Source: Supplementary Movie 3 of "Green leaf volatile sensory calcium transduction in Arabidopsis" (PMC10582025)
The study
The authors expose intact Arabidopsis plants to volatile compounds from damaged plants, or to single purified volatiles, and film cytosolic calcium in real time in the exposed ("receiver") plants.

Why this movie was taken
It tests volatiles from crushed leaves of the same species. The receiver is a whole Arabidopsis plant (about 2 weeks old, accession Col-0) on an agar plate, expressing the calcium sensor GCaMP3 (green, brighter when cytosolic calcium rises), seen by wide-field fluorescence microscopy. About 10 g of leaves from 2-month-old Arabidopsis (accession No-0) were homogenized in liquid nitrogen and put in 1.5-mL plastic tubes close to the receiver; the plate was closed with a clear cover and imaging started. The tubes are not labelled in the frames supplied, nor are leaf numbers. Single panel; the printed clock runs from 0 to 1400 s over 316 frames (about 4.4 s apart if evenly spaced). No scale bar is visible in the frames supplied.

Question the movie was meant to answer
Does calcium in the receiver plant change during exposure to volatiles from homogenized leaves, and if so, where and when?

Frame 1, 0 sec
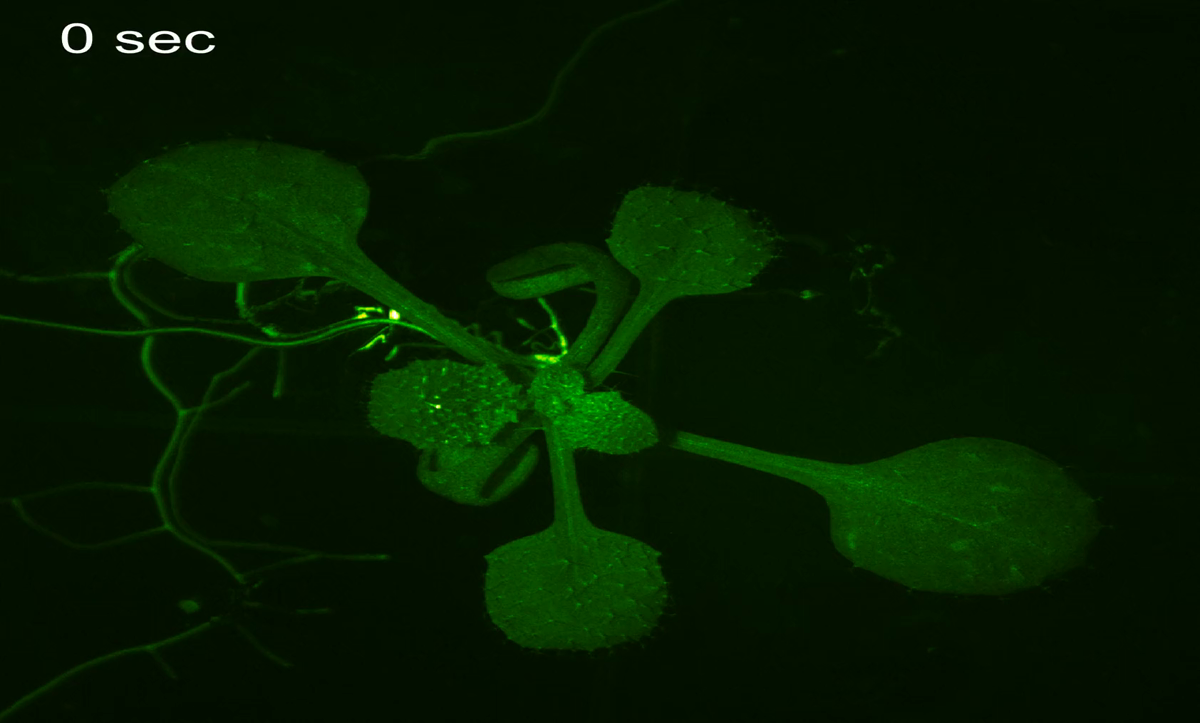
The receiver is a whole Arabidopsis rosette: two large, long-stalked leaves, probably the first true pair, two intermediate leaves, small hair-covered young leaves around the shoot apex, two curled organs that are probably the cotyledons, and branching roots. Resting plant cells hold cytosolic calcium near 100 nM by pumping it into the vacuole, ER and cell wall space. When channels open, calcium floods in and GCaMP3 brightens. Crushed leaves are known to release green leaf volatiles, six-carbon aldehydes and alcohols made from membrane lipids, among other compounds. These could enter through stomata or cross the cuticle, so the test is whether an unwounded neighbour converts them into a calcium signal.

The plant looks close to rest: the expanded blades are uniformly dim, with faint veins and no bright sector or travelling front. The young leaves are brighter and speckled, probably because their cells are small, rich in cytoplasm and crowded with trichomes. Some root segments near the crown are brightest, which may reflect strong expression, autofluorescence or locally high calcium. A single intensity image cannot separate these, so change over time is what matters. Because the volatile source was placed before imaging began, this is a starting reference rather than a true pre-exposure baseline.

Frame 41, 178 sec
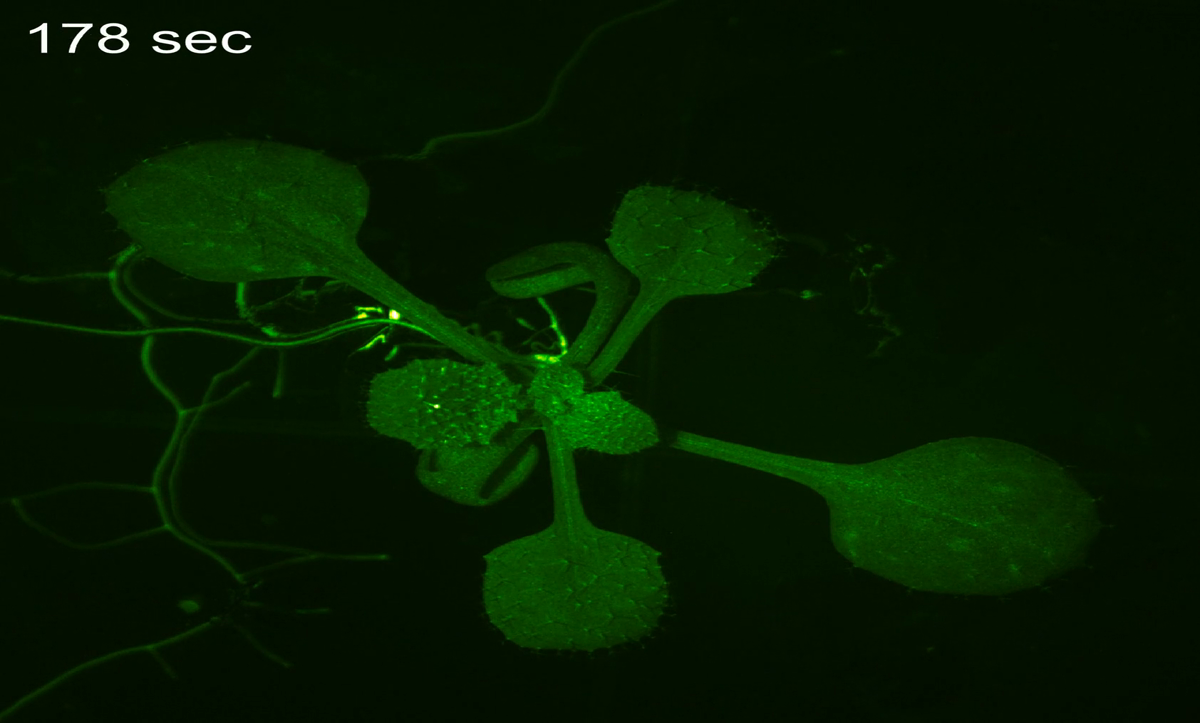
The plant is still holding cytosolic calcium near its starting level after almost three minutes of exposure. The expanded blades, petioles and young leaves keep the same GCaMP3 pattern, and no sector brightens beyond small flicker or spreads along a vein.

This quiet period argues against an immediate whole-plant response, but not against volatile sensing. Volatiles must leave the tubes, mix through the air in the plate and reach living cells through stomata or cuticle, probably building up to an effective dose. The leaf powder may also need to warm after liquid nitrogen before its enzymes make green leaf volatiles quickly. A weak rise in a few cells could be missed at this scale.

The bright root segments and the young-leaf speckles have stayed steady, which makes a short calcium transient unlikely there and favours strong expression or autofluorescence, although sustained high calcium remains possible. The steady signal also makes this stretch a useful working baseline.

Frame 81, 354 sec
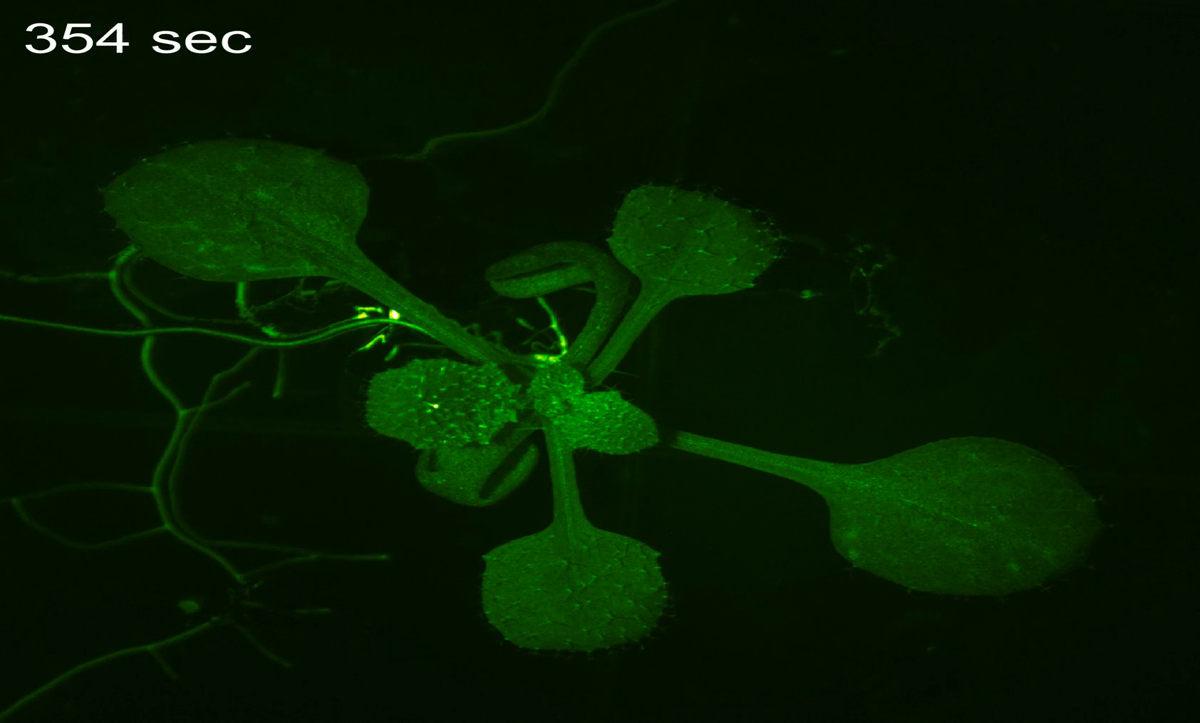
The plant has begun to raise cytosolic calcium in a few places after almost six minutes of exposure, although most of its tissue is still near the starting level. In one large leaf, GCaMP3 sharpens into small spots and thin streaks along one margin, where the brightest sites are about 30% above the start while the whole blade has gained only about 6%. The outer half of the hairy young leaf on the same side of the rosette has also brightened diffusely over the last minute or two. Petioles have gained roughly 5%, roots about 2%, and nothing travels along a vein.

This slow, local start makes a fast shock from closing the plate unlikely. A slower touch or draught response is not excluded, because in another study gentle touch of an Arabidopsis leaf tip raised calcium only after about four minutes (PMC10511701). It also differs from direct wounding, where glutamate leaking from damaged cells is known to launch leaf-to-leaf calcium waves within a minute or two. Here the receiver's cells are intact. Probably the active volatiles are only now reaching an effective dose inside the most exposed or most sensitive cells.

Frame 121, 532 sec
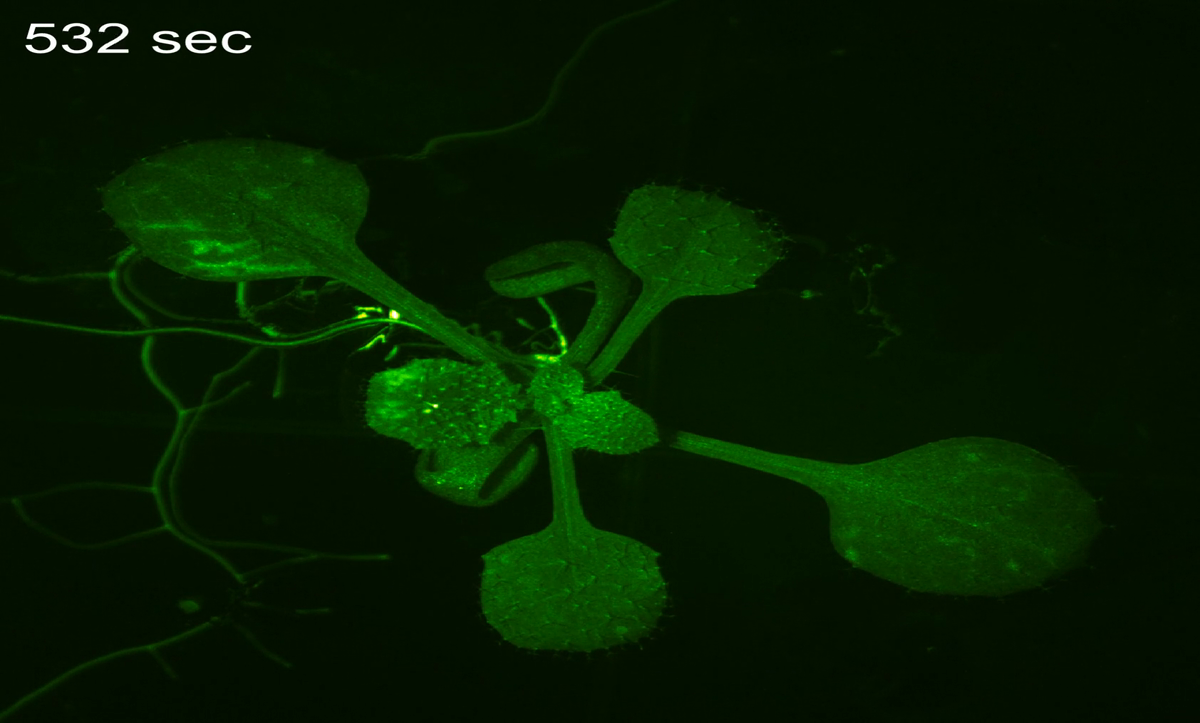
The receiver plant is now raising cytosolic calcium strongly, in one sector of a large leaf and in two smaller organs beside it. From about 400 to 450 seconds, GCaMP3 climbs steeply in the patches and streaks near the large leaf's margin that were faint at 354 seconds. The hairy young leaf on the same side does not simply follow: patches in its outer half brighten from about 380 seconds, and cells beside one bright hair flare from about 370, peak near 410 and then fade. The curled cotyledon beneath it joins from about 500 seconds, in speckles clearly brighter than before.

These rises build over tens of seconds and appear in separate organs, while the connecting petiole has gained only about 10% and no front runs through the crown. This favours local volatile entry over a vein-borne signal from one leaf. Green leaf volatiles probably reached an effective dose here first, opening calcium channels. The one-sidedness could reflect a nearby source, airflow or differing leaf sensitivity. Most other leaves are only slightly brighter and the roots are within about 2% of the start, which argues against a general illumination change.

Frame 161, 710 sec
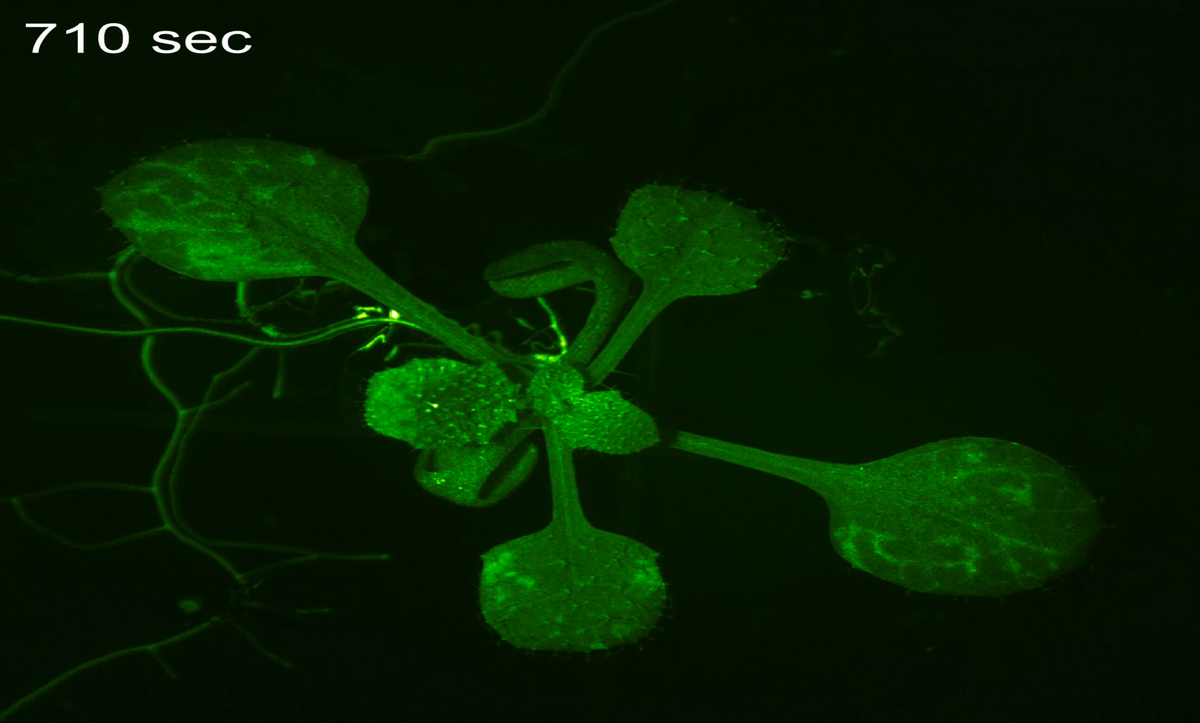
The rosette is now recruiting more leaves into the calcium response, each starting in its own patches. In the large leaf on the opposite side, where faint marginal spots were already present at 532 seconds, GCaMP3 brightens as scattered curved streaks from about 590 to 620 seconds and then strengthens. The lower intermediate leaf brightens on both flanks of its blade, more strongly on the one facing the first responders. In the first leaf, the earliest streak cells have lost about half their rise while neighbours gain, so the sector broadens and its average still climbs; new patches also appear across the midrib. The hairy young leaf's outer half fills into one bright zone, and the cotyledon's bright speckles peak near 560 to 600 seconds and decline.

Early cells are therefore probably pumping calcium back out as others begin. Petioles brighten only slowly, by about 10-20%, and no front crosses the crown, which further supports separate local entry through air over a vein-borne relay, although weak or electrical signals would be missed. The patchiness may reflect uneven stomatal opening or cell sensitivity. The other intermediate leaf changes little and the roots stay within about 5%, so the early one-sidedness now looks more like a difference in timing.

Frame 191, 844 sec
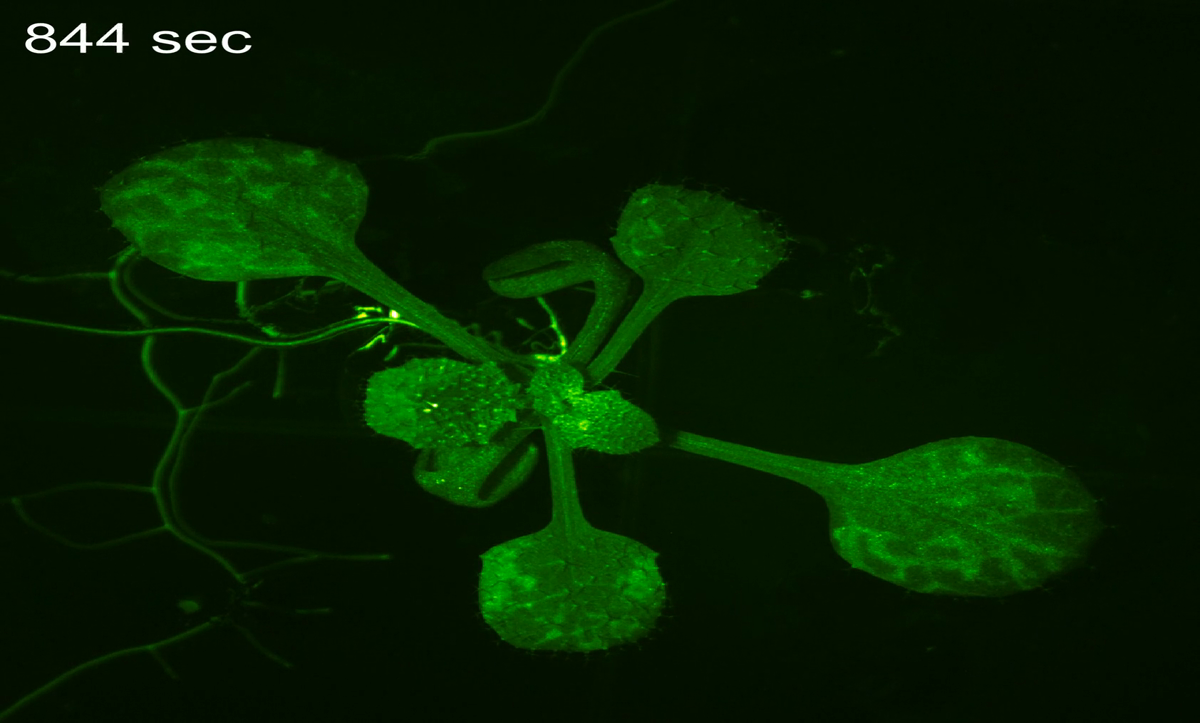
The leaves are now filling in from scattered starting patches, so more of each blade carries raised cytosolic calcium even as the earliest streaks lose their sharpness. In the later-responding large leaf, the thin curved GCaMP3 streaks hold until about 780 seconds, then broaden and join into a mesh around dim islands of cells, taking the whole blade from about 30% to 65% above its start. The opposite large leaf reaches a similar mottled state, and new patches appear in the lower intermediate leaf beyond its first bright flanks. The other intermediate leaf, quiet until now, joins from about 740 seconds with clear patches in the half of its blade nearer the curled cotyledon.

This slow, patchy spread probably reflects volatiles diffusing through the leaf's air spaces and recruiting less exposed or less sensitive cells, though short-range relay between neighbouring cells could look the same. The dim islands may be late or unresponsive.

The smaller young leaf beside the apex adds a compact focus near 796 seconds. It peaks within about 15 seconds, then opens into a small ring by about 840 as its centre dims first, which suggests that a brief rise passed outward to neighbours. Petioles brighten slowly without a front, and roots remain nearly steady.

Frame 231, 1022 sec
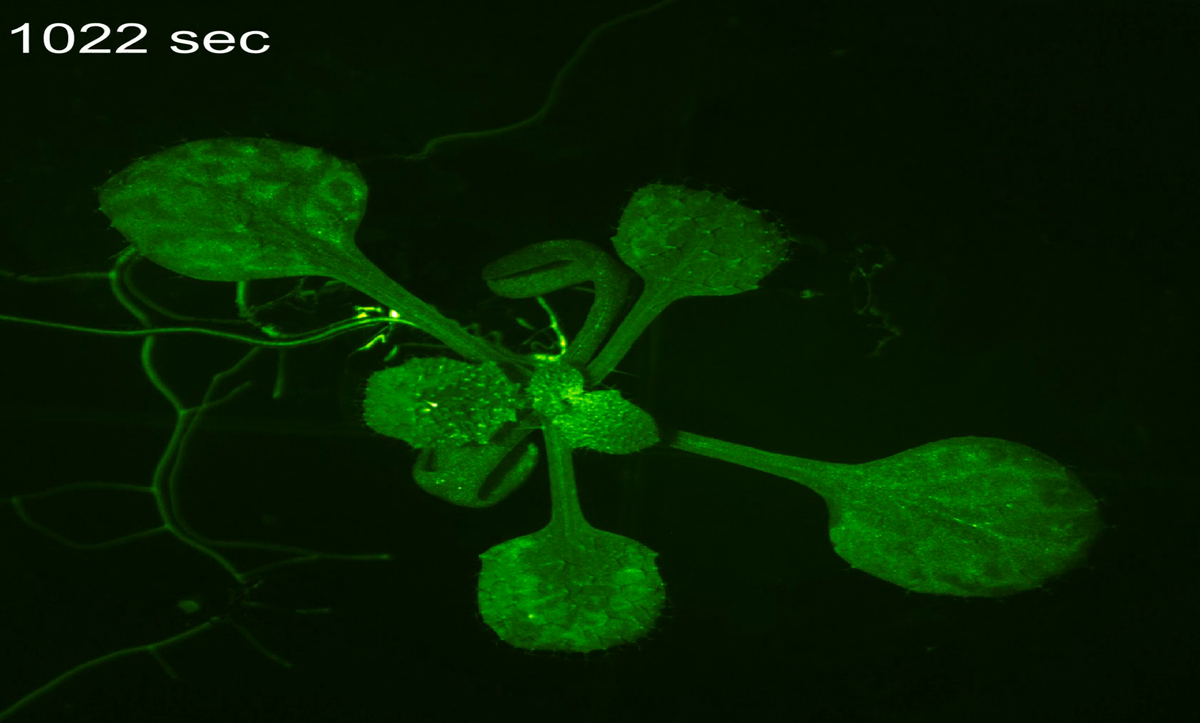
The leaves are moving from patchy onset to a mixed phase, with early cells lowering their calcium while late ones join. The later-responding large leaf reaches its highest average GCaMP3 signal near 970 seconds, about 75% above its start, while its mesh blurs and most dim islands fill; a few remain near the margin and tip. Many islands were therefore probably late rather than unresponsive. The first-responding large leaf stays mottled, and near its petiole end a ring of bright tissue surrounds a dim island from about 960 seconds. The lower intermediate leaf is still patchy and gains a new bright point around 1022. The other intermediate leaf's patches are brightest near 870 to 920 seconds and then soften.

The hairy young leaf shows one local transient clearly: a compact focus beside the bright hair appears at about 850 seconds, widens over the next minute or so with a crescent on its outer side, then mostly fades by 1022. Rapid entry followed by slower pumping into the vacuole, ER and cell wall space would fit. The smaller young leaf loses its earlier focus and keeps brightening at its base beside the apex.

These staggered rises probably reflect continuing volatile supply. Petioles gain slowly and roots little, so a long-distance relay still has no visible support.

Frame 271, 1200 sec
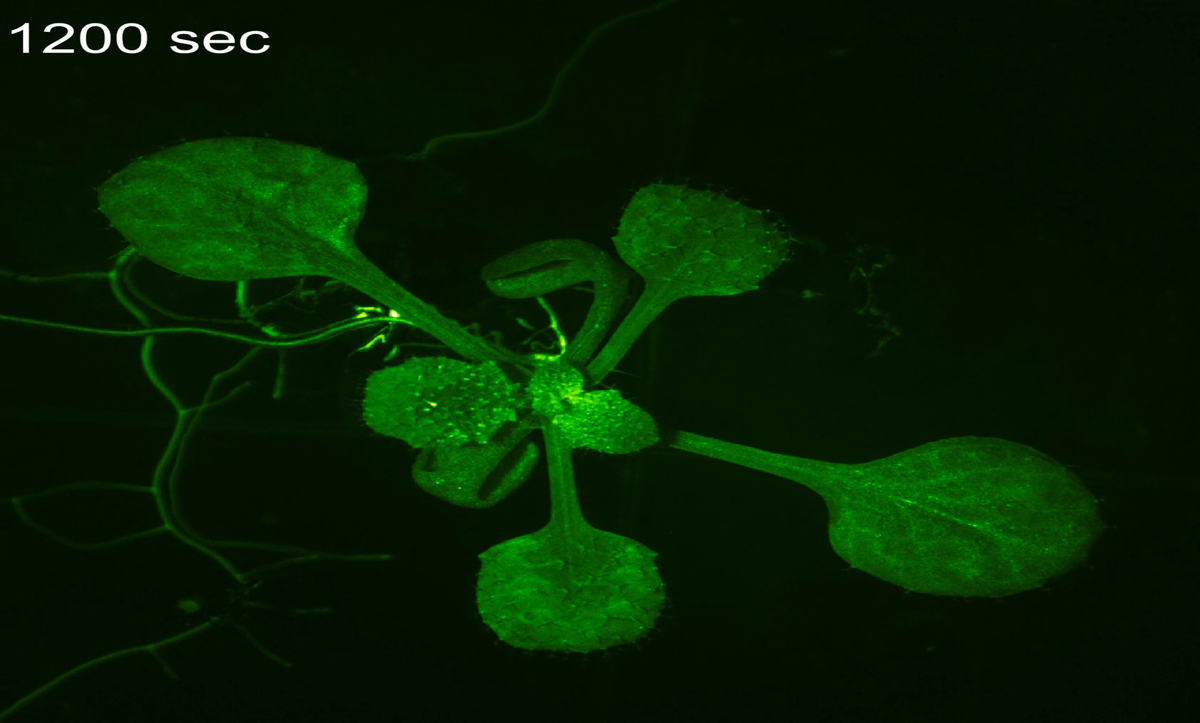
The expanded leaves are passing their calcium peak and evening out, but recovery has only begun. The first-responding large leaf and the lower intermediate leaf reach their highest average GCaMP3 signal near 1110 seconds, about 65-70% above the start, and have given back only a small part by 1200. Much of the smoothing therefore comes from dim islands filling in as well as from bright patches fading. In the first-responding leaf, the ring near the petiole end stays distinct to about 1110 seconds and breaks up over the next half-minute to minute, leaving that end brighter than the rest. In the opposite large leaf, which is further into recovery, a focus near the midrib peaks around 1071 seconds and fades, and the veins stand out against a smoother blade.

The lower intermediate leaf's focus peaks near 1040 seconds, opens into a ring by about 1071, flares again near 1125 to 1140 and is gone by 1200, leaving its centre darker than its surroundings. This suggests that neighbours rise as the central cells recover, through short-range relay or outward diffusion of a released or airborne compound.

Pumping probably begins to outpace entry in the expanded blades. The youngest leaves, the apex and the petioles are still slowly brightening, and steady roots argue against bleaching.

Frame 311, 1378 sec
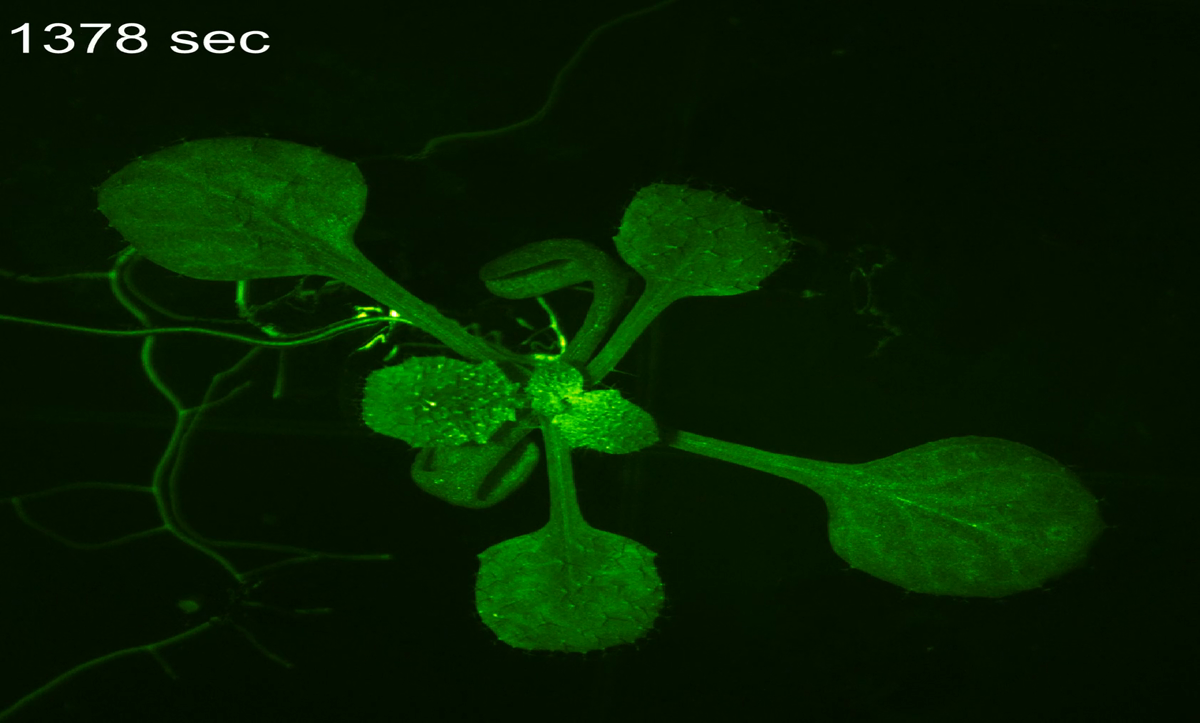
The expanded leaves are lowering their calcium more clearly and evenly, yet isolated cell groups can still fire. Both large blades fall to just under 50% above their starting GCaMP3 signal, from 60-65% at 1200 seconds, as the last mottling and the brighter zone near the first leaf's petiole end fade. They are smoother but not back to rest. The youngest tissue does not follow: the small young leaf's base and the apex beside it hold their high level, and the hairy leaf and petioles keep brightening slightly.

The later-responding large leaf makes one new compact focus in its outer blade, starting near 1290 seconds and brightest near 1315. Its centre dims first, so a ring widens outward by 1346 and is faint by 1378. Like the ring in the lower intermediate leaf, this suggests a brief rise passed outward to neighbours while the centre pumps calcium out. Such a small, self-limiting spread probably favours short-range relay, though local volatile diffusion remains possible. A further bright point appears near the margin of the lower intermediate leaf from about 1373 seconds.

Desensitization is therefore not complete across all cells; falling volatile supply may contribute. No front runs along petioles or roots, so the visible response remains one of local, asynchronous leaf transients.

